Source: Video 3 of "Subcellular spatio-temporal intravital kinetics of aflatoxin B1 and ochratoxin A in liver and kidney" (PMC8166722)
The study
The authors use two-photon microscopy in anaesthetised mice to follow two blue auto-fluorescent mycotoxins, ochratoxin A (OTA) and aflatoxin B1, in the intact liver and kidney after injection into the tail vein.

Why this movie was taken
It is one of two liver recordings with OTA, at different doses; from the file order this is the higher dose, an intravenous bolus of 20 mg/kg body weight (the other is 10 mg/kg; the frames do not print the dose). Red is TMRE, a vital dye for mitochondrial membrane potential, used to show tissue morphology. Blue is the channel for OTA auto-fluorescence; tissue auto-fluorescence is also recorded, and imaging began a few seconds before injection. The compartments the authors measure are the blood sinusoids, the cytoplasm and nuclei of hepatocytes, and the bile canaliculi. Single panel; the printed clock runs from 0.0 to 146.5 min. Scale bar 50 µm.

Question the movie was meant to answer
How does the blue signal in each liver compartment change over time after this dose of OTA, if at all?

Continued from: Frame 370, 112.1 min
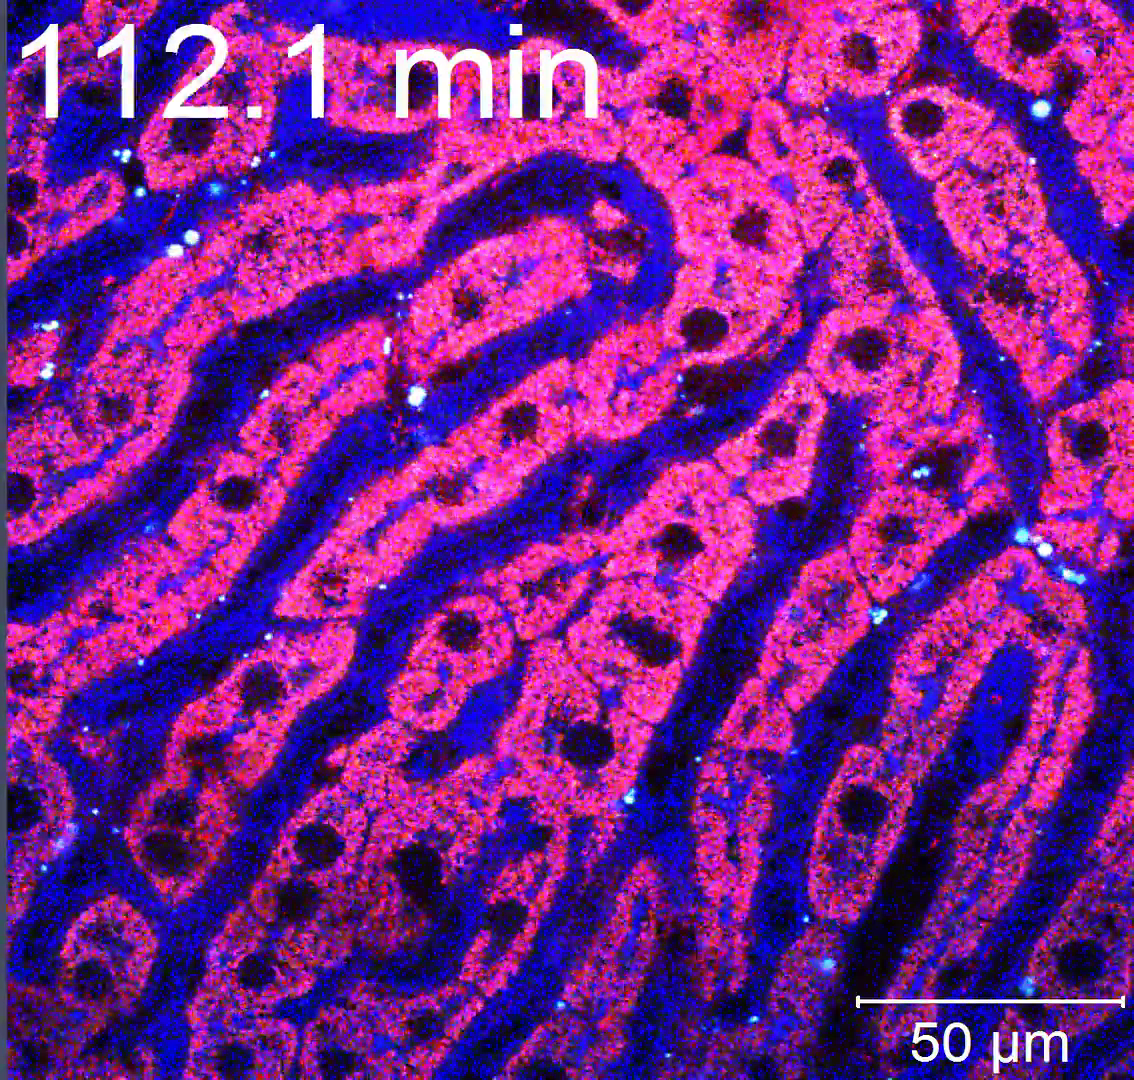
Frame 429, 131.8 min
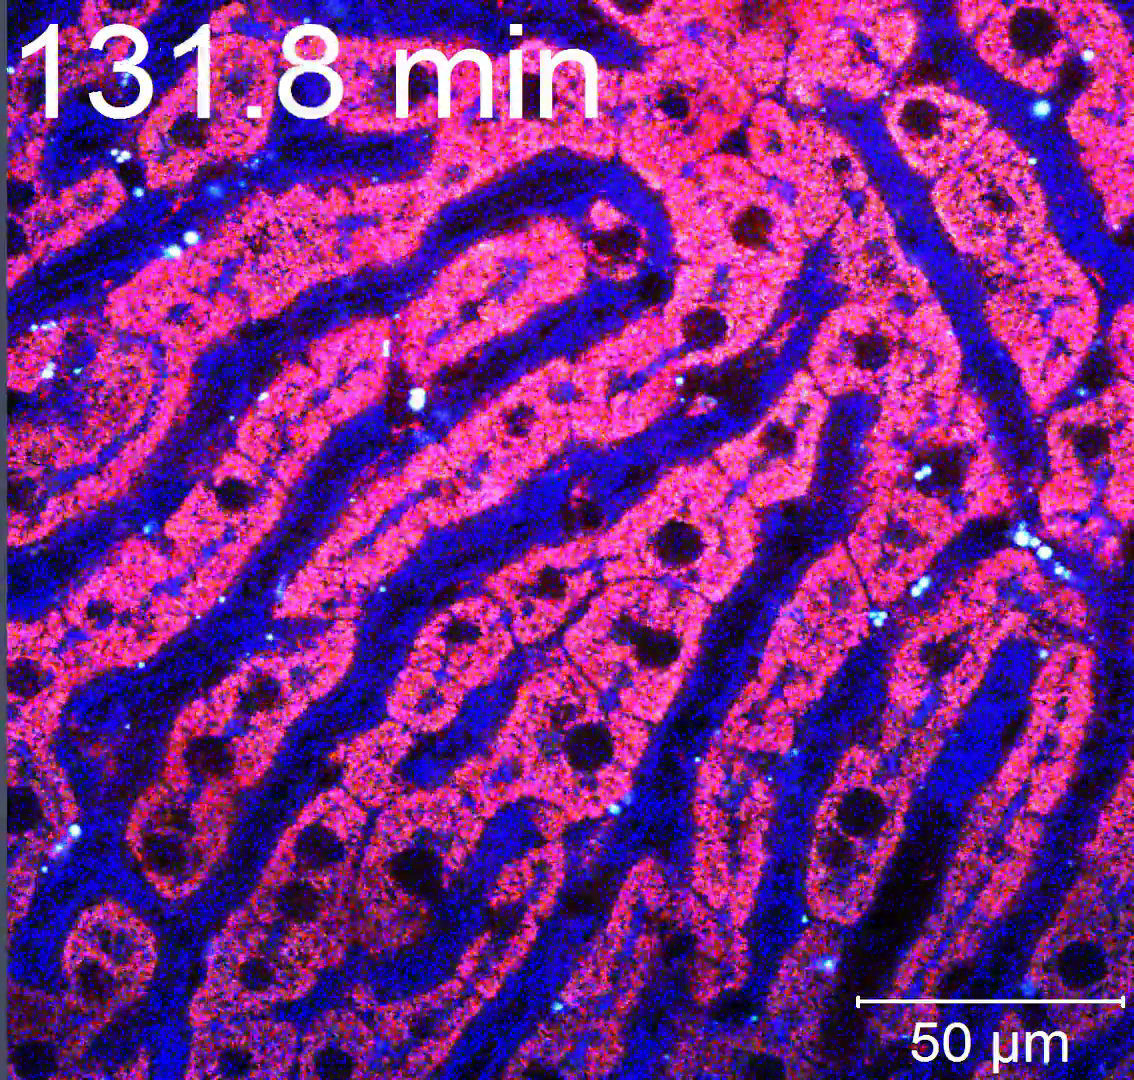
Hepatocytes keep losing OTA-channel signal slowly beyond two hours, while plasma stays loaded. Cytoplasm has now shed about two fifths of its early gain and the nuclei have fallen in step, so movement out of the cells, or breakdown within them, probably exceeds uptake. Canaliculi decline slightly too but remain clearly brighter than the cytoplasm, including a curved one in the left-edge plate, so bile still carries OTA at a lower level. The separate cytoplasmic auto-fluorescence continues to rise.

The long central sinusoid alternates between dark-cored (125.1 min) and more evenly filled (131.8 min), so passing red cells still explain its swings. The lower-right stretch stays nearly black while the channel just above it is well filled, so OTA still reaches the adjoining segment.

In the hairpin, a dark round body appears just below the resident cell by 115.5 min and stays through 131.8 min, with OTA-bearing plasma around it. It may be an adherent leukocyte or a sinusoidal-cell nucleus brought into view, since hepatocyte nuclei appear and vanish over the same period. The central sinusoid's body also persists.

Refocusing sharpens dark borders around the central hepatocytes; these lack OTA signal and are probably lateral membranes. TMRE is broadly retained.

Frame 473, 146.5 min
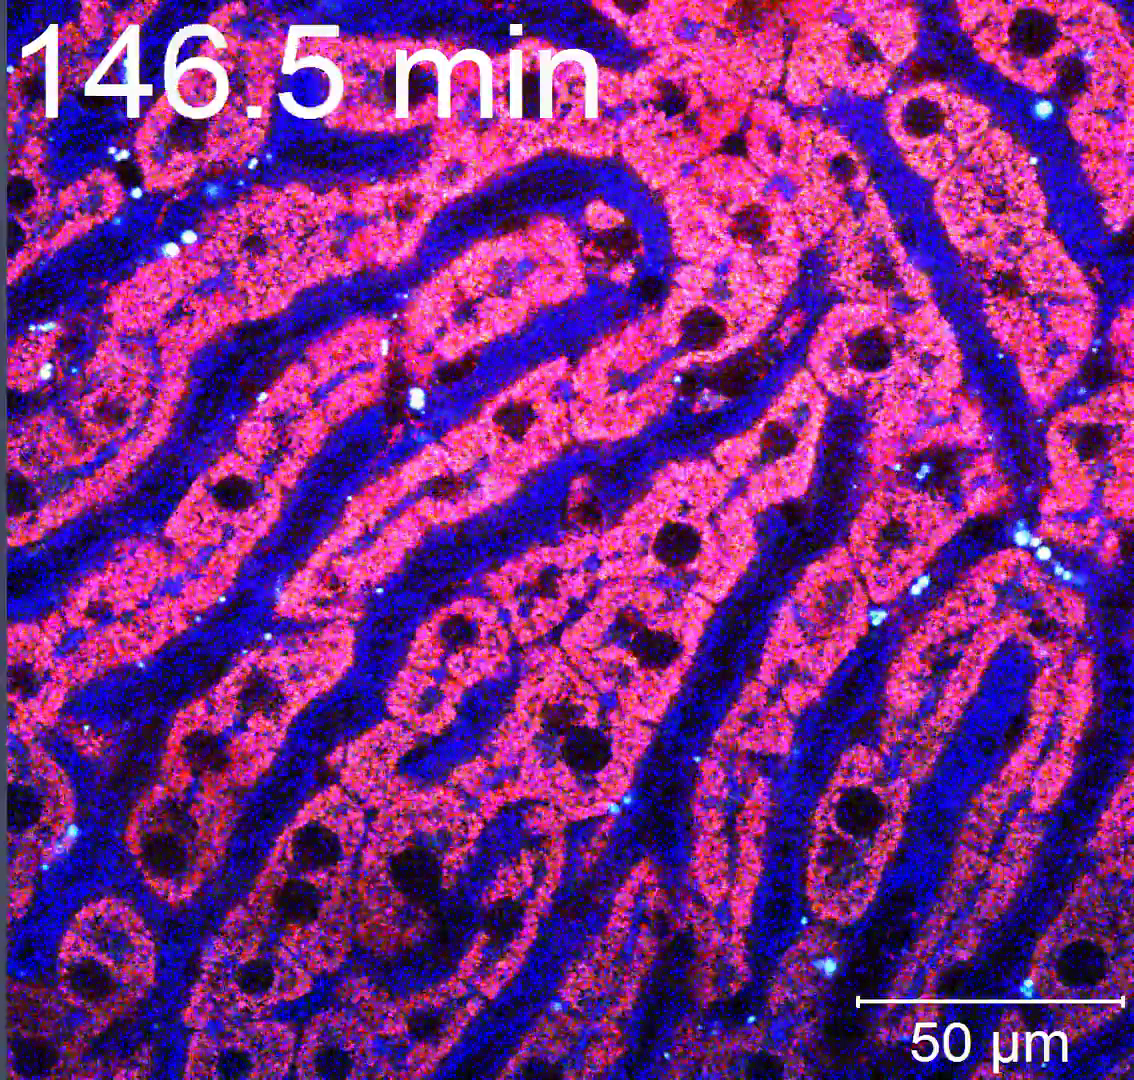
Plasma re-enters part of the lower-right stretch from which it had been excluded since about 40-60 min. The upper edge of the black zone retreats roughly 15 µm along the channel, mostly after 141 min, so that about half of the zone holds OTA again at 146.5 min while its lower half stays dark. A slow or packed column of red cells probably loosened or moved on; the zone had lasted through many focal shifts, so refocusing is a weaker explanation. The obstruction was therefore at least partly reversible. The hairpin's resident cell and the central sinusoid's body stay put.

Plasma remains loaded almost two and a half hours after the bolus, but hepatocytes have lost nearly half of the signal they gained in the first minutes, and the nuclei about as large a share of theirs. Canaliculi are somewhat dimmer than at their peak yet still about a third brighter than the cytoplasm, so bile still contains OTA as the cells slowly empty.

The separate cytoplasmic auto-fluorescence ends at about three and a half times its starting level, which is why hepatocytes look paler. Similar slow rises accompany the lower OTA dose and aflatoxin, so this is not specific to OTA at this dose. TMRE persists, with no widespread depolarisation visible.

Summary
Hepatocytes work in plates between blood sinusoids, taking solutes from plasma on one face and secreting into bile canaliculi on another. At 0.0 min they hold TMRE, so their mitochondria are energised, and the sinusoids carry almost no OTA-channel signal. OTA arrives with the blood just after 0.3 min and fills nearly all sinusoids by 0.5 min. Hepatocytes take it up within seconds and level off by about 2.5 min at some 60% above their starting signal. Nuclei gain less and stay dimmest. Canaliculi outshine the cytoplasm from about 2 min and plateau by about 12 min, so OTA is secreted into bile. Blood signal dips by about 2.2 min and then holds to 146.5 min, fitting the tight albumin binding known from other work. From about 50 min hepatocytes slowly lose signal. Red cells displacing plasma, passing or adherent blood cells and focal drift cause most other changes. TMRE persists, giving no sign of widespread depolarisation.

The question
The movie answers largely, in relative terms. Sinusoids: absent at 0.0 min, peak near 0.6 min, slightly lower by 2-5 min, then no clear clearance to 146.5 min. Cytoplasm: rises from about 0.4 to 2.5 min, plateaus to about 50 min, then loses nearly half of its gain by 146.5 min; baseline auto-fluorescence adds uncertainty. Nuclei: nearly double from a low baseline by about 3-5 min, then fall with the cytoplasm; blur from the cytoplasm may account for part of this. Canaliculi: brighter than cytoplasm from about 2 min, plateau by about 12 min, slight late decline. Near-saturated display hides their true peak. After 10 mg/kg, the companion movie shows sinusoidal OTA but no canaliculi standing out, so visible secretion seems to depend on dose. In other work, wild-type mice given 5 mg/kg showed no detectable biliary transport, while lowering albumin raised uptake and secretion [PMC9525345]; a larger unbound fraction could act likewise here. One animal per dose cannot prove it.

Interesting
One lower-right sinusoid stretch goes black from its lower end between about 36 and 62 min, then about half refills by 146.5 min. Packed red cells may have stalled and loosened. I am fairly sure of the exclusion and partial refilling, less sure of the cause. Labelled red cells and fast line scans would test it, with vehicle controls for any OTA effect.

TMRE-marked cells hold position at the hairpin bend from the start and in the central sinusoid from about 38 min. Others leave: one detaches at about 29.5 min, another at about 55 min, and one crawls back and forth in the hairpin between 95 and 106 min at 4-11 µm/min. The first two are probably resident Kupffer cells and the rest leukocytes; residence is fairly secure, identity is not. F4/80 and Ly6G antibodies would separate them.

Hepatocytes look paler by 146.5 min because a separate, probably tissue auto-fluorescence signal in their cytoplasm rises about three and a half fold. It rises about threefold in the lower-dose and aflatoxin movies too, so it is not specific to this toxin or dose; imaging, anaesthesia, TMRE products or a redox shift could cause it. TMRE bleed-through is unlikely, since TMRE-bright blood cells lack it. A vehicle control and lifetime imaging of NAD(P)H and flavins would distinguish these.

